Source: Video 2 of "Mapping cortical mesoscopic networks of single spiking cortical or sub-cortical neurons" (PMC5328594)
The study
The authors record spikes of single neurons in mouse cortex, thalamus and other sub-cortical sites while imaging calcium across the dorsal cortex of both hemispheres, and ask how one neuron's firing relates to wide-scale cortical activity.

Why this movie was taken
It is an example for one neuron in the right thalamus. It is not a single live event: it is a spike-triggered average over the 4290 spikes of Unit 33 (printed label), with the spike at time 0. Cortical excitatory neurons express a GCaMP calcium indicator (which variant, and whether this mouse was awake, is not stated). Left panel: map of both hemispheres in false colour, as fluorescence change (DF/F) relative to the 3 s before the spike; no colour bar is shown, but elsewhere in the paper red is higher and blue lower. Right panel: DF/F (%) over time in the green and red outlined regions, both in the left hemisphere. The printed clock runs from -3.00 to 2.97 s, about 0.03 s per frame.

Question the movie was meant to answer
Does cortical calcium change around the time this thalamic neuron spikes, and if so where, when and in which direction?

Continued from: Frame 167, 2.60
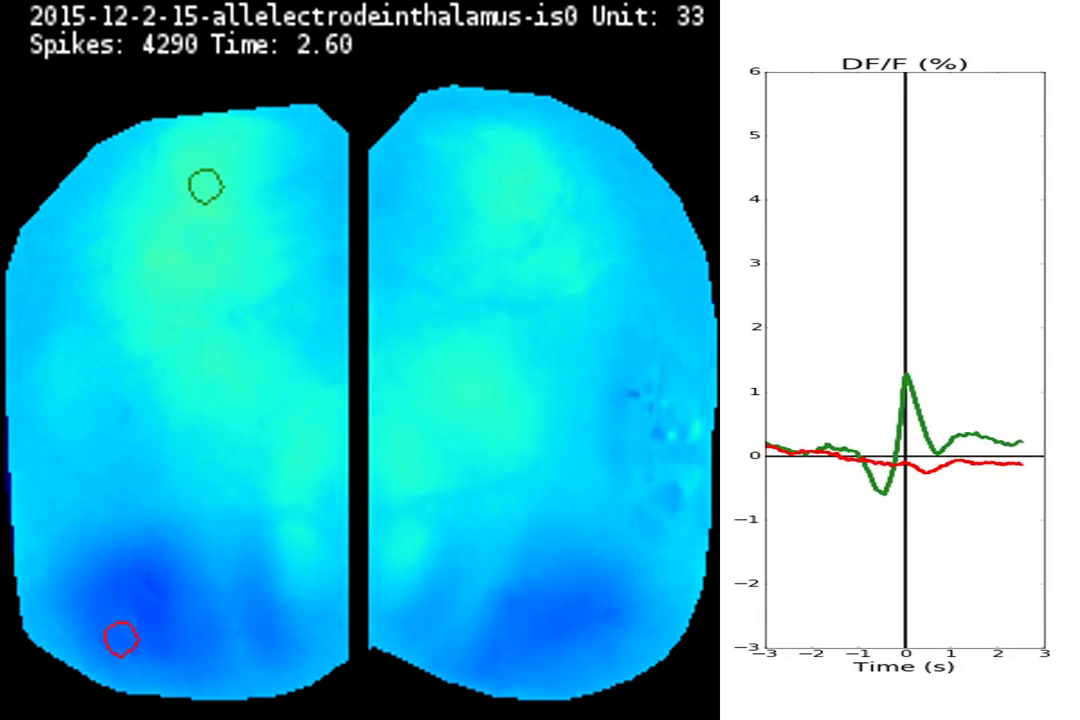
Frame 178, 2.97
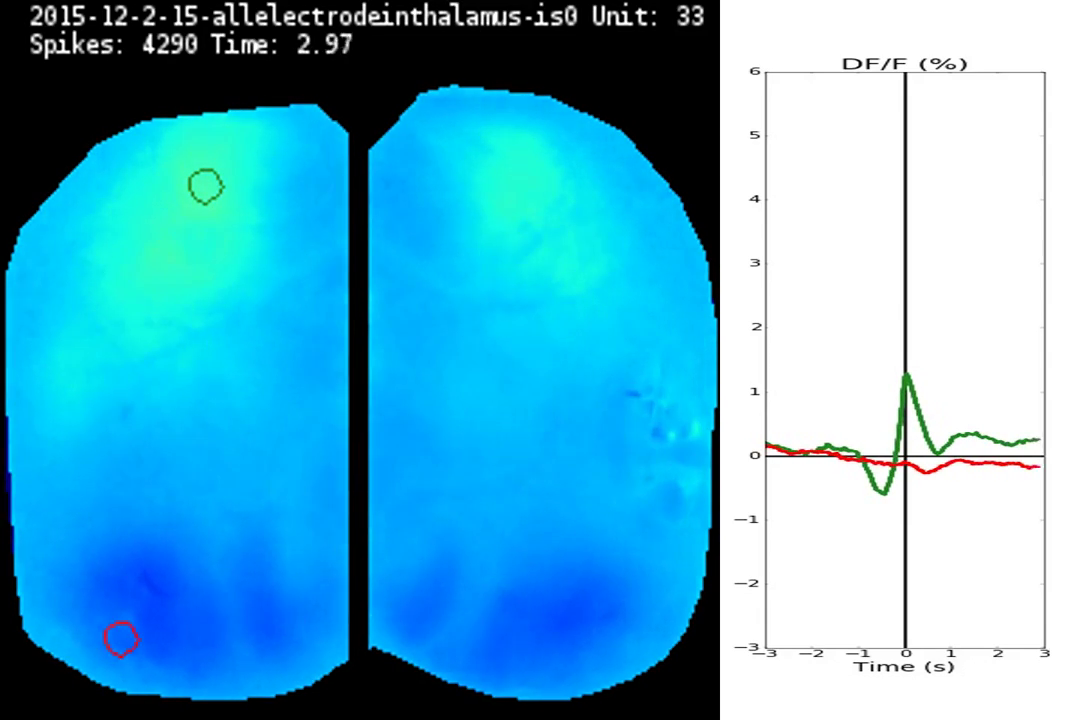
Mid-cortex and retrosplenial cortex drop out of the shared elevation, leaving mainly the frontal cores in both hemispheres, the left one stronger. The retreat I described at 2.60 was premature: mid-cortex and the paired midline strips recover briefly at 2.66, then lose most of their signal by 2.73. The right mid-cortex patch lingers until about 2.83, while a left frontal-to-lateral band, probably motor and somatosensory, strengthens and then shrinks. Oblique posterior lows deepen on both sides. The first drop is fast for GCaMP clearance, so a whole-map shift may add to falling activity.

The anterior trace rises to about 0.25% while the posterior one slips to nearly -0.2%, both within the range of slow drift. Across the movie, two spike-linked changes stand out from that drift. One is the bilateral anterolateral sequence: a trough near -0.45 s, then a rise beginning before the spike and peaking near 1.3% just after it. The other is the fall of medial and retrosplenial cortex to almost -0.5% about half a second after the spike, with a rebound along the midline by about 1 s. Posterior cortex shows no comparable peak. This fits a thalamic neuron embedded in a shared thalamocortical state, but the average cannot establish which side drives the other.

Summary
Thalamic relay neurons excite cortex, and deep-layer pyramidal cells excite thalamus back, so one thalamic neuron's spikes can lead, follow or share a driver with cortical activity. GCaMP shows excitatory-cell calcium averaged around 4290 such spikes, lagging the firing itself. From -3.00 to about -1.6 s, cortex shows only weak fluctuations, many of them small whole-map shifts, with both outlined regions within about 0.2% of baseline. Calcium then falls across both hemispheres, in mid-cortex, then retrosplenial, then frontal areas. Anterolateral cortex, probably frontal-motor and anterior somatosensory, reaches a trough of about -0.6% near -0.45 s. It climbs steeply before the spike, passing half its rise about 0.1 s ahead, peaks near 1.3% at about 0.07 s, and returns to about 0.05% by roughly 0.7 s. Medial and retrosplenial cortex fall instead from about 0.1 s, to almost -0.5% at 0.5 s, and the midline then rebounds to about 0.25% by 1.1 s. An anterolateral plateau near 0.35% follows at about 1.2 to 1.6 s. At 2.97 s frontal cores remain mildly high and posterior cortex, probably visual, low. Area names are inferred from position.

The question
Yes: cortical calcium changes around this neuron's spikes, most strongly in anterolateral cortex of both hemispheres. It falls to about -0.6% near -0.45 s, rises before the spike (frame -0.03), and peaks near 1.3% just after time 0. Retrosplenial and mid-cortex show little or no rise at the spike and then fall to between -0.3 and -0.5% by 0.5 s; the posterior trace, about -0.25%, misses most of this. The map has no colour bar, but its colours follow the two traces on one fixed scale, so these sizes can be estimated. No shuffled-spike control is shown. Two other thalamic neurons shown the same way (Videos 3 and 4) give different areas, signs and timing, so the pattern is not a fixed product of the averaging. The movie does not establish whether thalamus drives cortex, follows it or shares a driver.

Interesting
1. A trough precedes the peak. Cortical quiet might prime this neuron for a rebound burst; in sleep and anaesthesia, thalamic relay neurons do begin each active state with a low-threshold burst (PMC3173871). I am fairly sure of the sequence and unsure of the cause. Temporal filtering could contribute, but no sub-baseline undershoot follows the peak, and the cortical neuron of Video 1 has a larger peak with a proportionally much smaller dip. Average isolated spikes and first spikes of bursts separately, using unfiltered data.

2. The response is bilateral and both sides peak together, yet the left frontal core is stronger (about 1.3 against 1.0%) although the neuron lies in right thalamus. This suggests a shared state, callosal spread or common arousal. I am confident that it is bilateral, less so about the asymmetry, which uneven expression or illumination could produce. Record left thalamus too, and silence one cortical hemisphere or callosal input.

3. Medial and retrosplenial cortex sink while anterolateral cortex is active (0.47), recover from about 0.55 s while the cores are still falling, and then overshoot along the midline. This could mean network competition or reduced medial drive followed by rebound. I am fairly sure of the opposition, but not that it is neural. Record retrosplenial spikes and correct for blood volume with a calcium-independent wavelength.

